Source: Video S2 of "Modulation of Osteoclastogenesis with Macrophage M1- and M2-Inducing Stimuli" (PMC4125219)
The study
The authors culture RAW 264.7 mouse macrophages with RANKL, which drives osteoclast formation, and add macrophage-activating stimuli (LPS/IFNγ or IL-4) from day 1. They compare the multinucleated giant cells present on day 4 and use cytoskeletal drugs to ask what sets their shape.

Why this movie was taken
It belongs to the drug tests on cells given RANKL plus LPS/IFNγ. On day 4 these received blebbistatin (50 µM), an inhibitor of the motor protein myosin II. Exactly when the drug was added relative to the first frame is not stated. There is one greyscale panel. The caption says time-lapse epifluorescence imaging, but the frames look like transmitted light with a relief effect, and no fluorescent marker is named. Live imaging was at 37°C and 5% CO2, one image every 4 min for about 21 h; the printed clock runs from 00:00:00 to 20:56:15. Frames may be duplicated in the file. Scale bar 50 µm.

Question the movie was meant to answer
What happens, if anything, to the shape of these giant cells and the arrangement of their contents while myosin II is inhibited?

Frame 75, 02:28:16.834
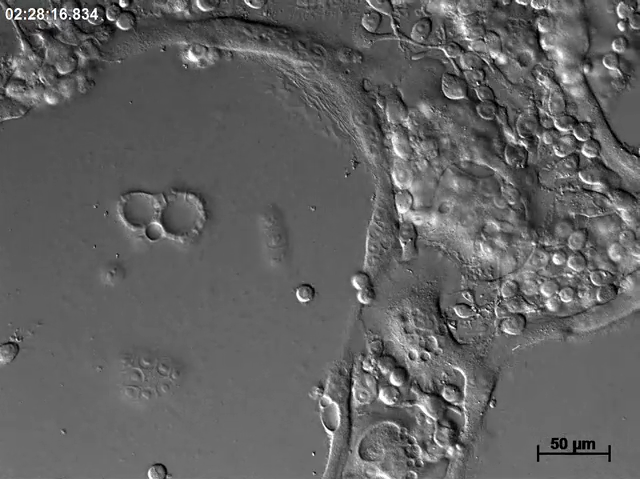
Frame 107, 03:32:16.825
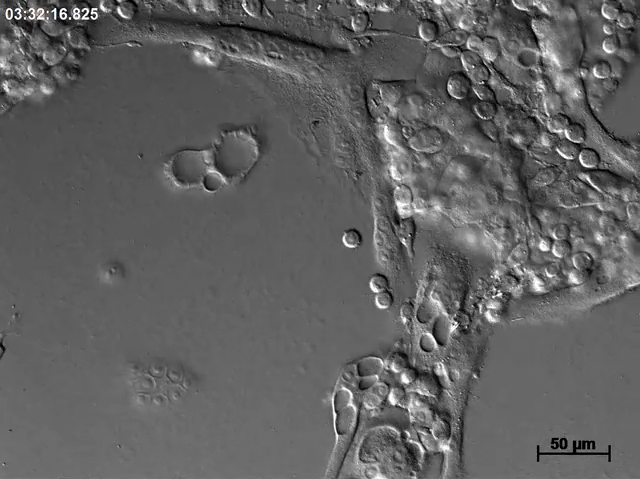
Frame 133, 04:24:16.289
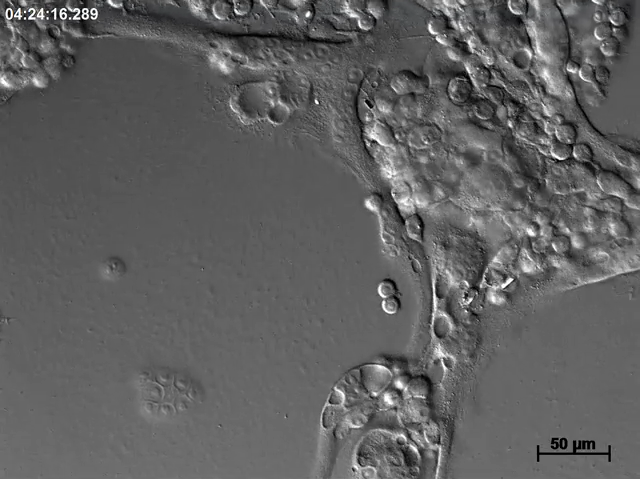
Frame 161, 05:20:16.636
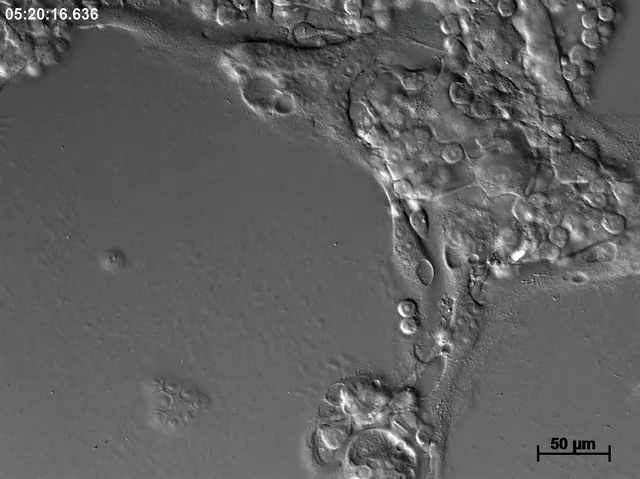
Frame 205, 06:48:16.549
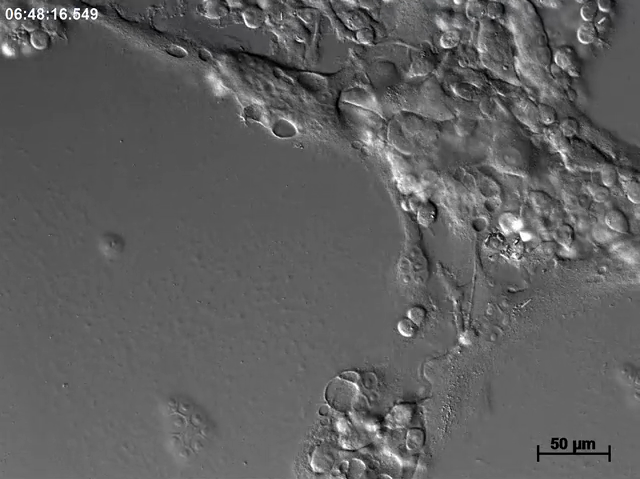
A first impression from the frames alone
One body stays put for about 7 h where neighbouring vacuoles are carried away, then travels to the rim. Seen: by about 1:44 a small round body lies just below the vacuole cluster, apparently shed from its granular fringe. The vacuoles leave and dock by 4:16, but this body stays almost still until about 9 h. It then drifts outward with growing speed and meets the rim by about 13:12. Inference: two cargoes that start side by side have very different departure times, so one uniform cytoplasmic flow is hard to defend. Transport may instead be selective, with the body adherent or uncoupled until something engages or releases it. It could be a nucleus, or a cell or dead fragment under the sheet. The notes record its arrival but not this contrast.

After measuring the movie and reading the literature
A straggling likely nucleus drifts late to rim
In one giant macrophage given a myosin II blocker, one small body, probably a single nucleus, lags hours behind a cluster of vacuoles that started beside it, but it creeps outward with only one real pause of about 1.2 h and joins the rim at about 13 h.

The cause is untested: there is no DNA label, microtubule label or z-stack, and everything rests on one body in one cell.

What is seen. At the first frame the giant cell still holds a vacuole cluster, an island of about eight nuclei, and granular material between them. The "lone body" is already there; it was not shed at 1:44. It becomes obvious when the granular material withdraws and leaves a dome about 14 µm wide with a central spot.

Its lag behind the vacuoles is real. They start 31 µm apart and are 151 µm apart at 4 h, when the vacuoles reach the rim; the body arrives at about 13.2 h. Two trackers agree, and neighbours moving opposite ways rule out stage drift as the main cause. Yet "stays put for about 7 h" is wrong. It stands still only from about 2.5 to 3.7 h, then creeps at 5-8 µm/h, covering 29 µm before 9 h, and later exceeds 30 µm/h. The first reader also left out the nuclear island, slow too and leaving the other way.

What it probably is. After arrival it flattens into a faint rounded profile with a spot, like rim nuclei. A stranded nucleus is likely; a small cell under the sheet remains possible, since the dome is wider than nearby nuclei.

Why it is late. Its speed climbs steadily as the rim ahead nears, from 4-5 µm/h at 110 µm to 36 at 19 µm, which argues against a sudden release. But distance to the rim is not enough: with about 100 µm of clear path ahead, vacuoles ran at 39-52 µm/h and the body at 8-11. A linear-flow model also failed, even giving the wrong direction early on, so I cannot claim the body sat on a simple flow divide. The first reader's doubt about one uniform flow is therefore fair. Selective transport is not established: the comparison is across different times and sectors, and an elongated island with a nucleus-like spot moved fast.

Elsewhere. The hours-long lag recurs in 0 of 2 other movies. Two dome-like bodies join the rim quickly under cytochalasin D, and untreated nuclear islands join the border at different times. Drug dependence cannot be tested.

In print. The source reports nuclei moving outward in groups (Fig 8) and rippling in this movie, not this body; Figs 1, 6 and 7 add only the end arrangement. What is left as new is one body's timing: a modest case of a known process.

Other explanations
1. Cargo-selective transport, anchor or engagement event (about 30% as mechanism). For: at similar clear path ahead vacuoles are about 4-5 times faster than the body; both the body and the nuclear island are slow; 1.2 h standstill. Against: gradual restart at 5-8 µm/h for about 5 h; the vacuole comparison is at another time and sector; the elongated island, which seems to hold a nucleus-like spot (by eye), was fast (49 µm/h). Untested: no microtubule or adhesion label.
2. Small live or dead cell or fragment under the sheet (about 20% for identity). For: dome wider than nuclei. Against: in the granular bridge at frame 1, nucleolus-like spot, rim profile after arrival. Untested: z-stack.
3. Object riding on the surface (about 5%). The one loose cell tracked moved at 23-42 µm/h from 0.4 h, unlike the body.
4. Stage drift or tracking error. Excluded as main cause by simultaneous opposite motions and two trackers.
5. Blebbistatin effect. Not testable: 1 movie, drug time unknown; untreated nuclear islands also reach the border at different times.

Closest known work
Nearest: PMC4125219, the source (opened). Same: nuclei leave the centre for the rim, in separate groups. Left as new: only the timing and speed of 1 body against its neighbours in 1 cell.
PMC9035892 (review; opened at passages). Same: Langhans nuclei lie along the border. Differs: no live motion in passages returned.
PMC12863296 (osteoclasts; opened at passages). Same: centrosomal proteins differ between osteoclast nuclei, a possible basis for unequal pull. Differs: no rim migration in passages returned.
PMC9259616 (cricket embryo; not opened, abstract start). Same: syncytial nuclei move to the cortex, speed varying with local density. Differs: embryo, dividing nuclei.
PMC6775453 (oomycete hyphae; not opened, abstract start). Same: nuclei dragged with cytoplasm or actively rerouted. Differs: organism, geometry.

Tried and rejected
- Linear-flow fit to predict the body's motion: failed, wrong direction in the first window, unstable stagnation point. It counts against my divide reading as well as against uniform flow.
- Distance-to-rim test by ray casting: usable for the body; for vacuoles the nearest-rim value is stuck at the search limit (self-texture) and only the path ahead is usable; for the nuclear island most rays left the image.
- Background texture as a flow map: mostly zero shift; possible compression freezing.
- S3 island tracks: scores fell to 0.59 and no clock was seen, so no speeds quoted.
- A small sharp dot in S3, about frames 151-211: probably debris, not counted.
- Nine of ten literature searches used; none found live tracking of single nuclei to the rim of Langhans-type cells.

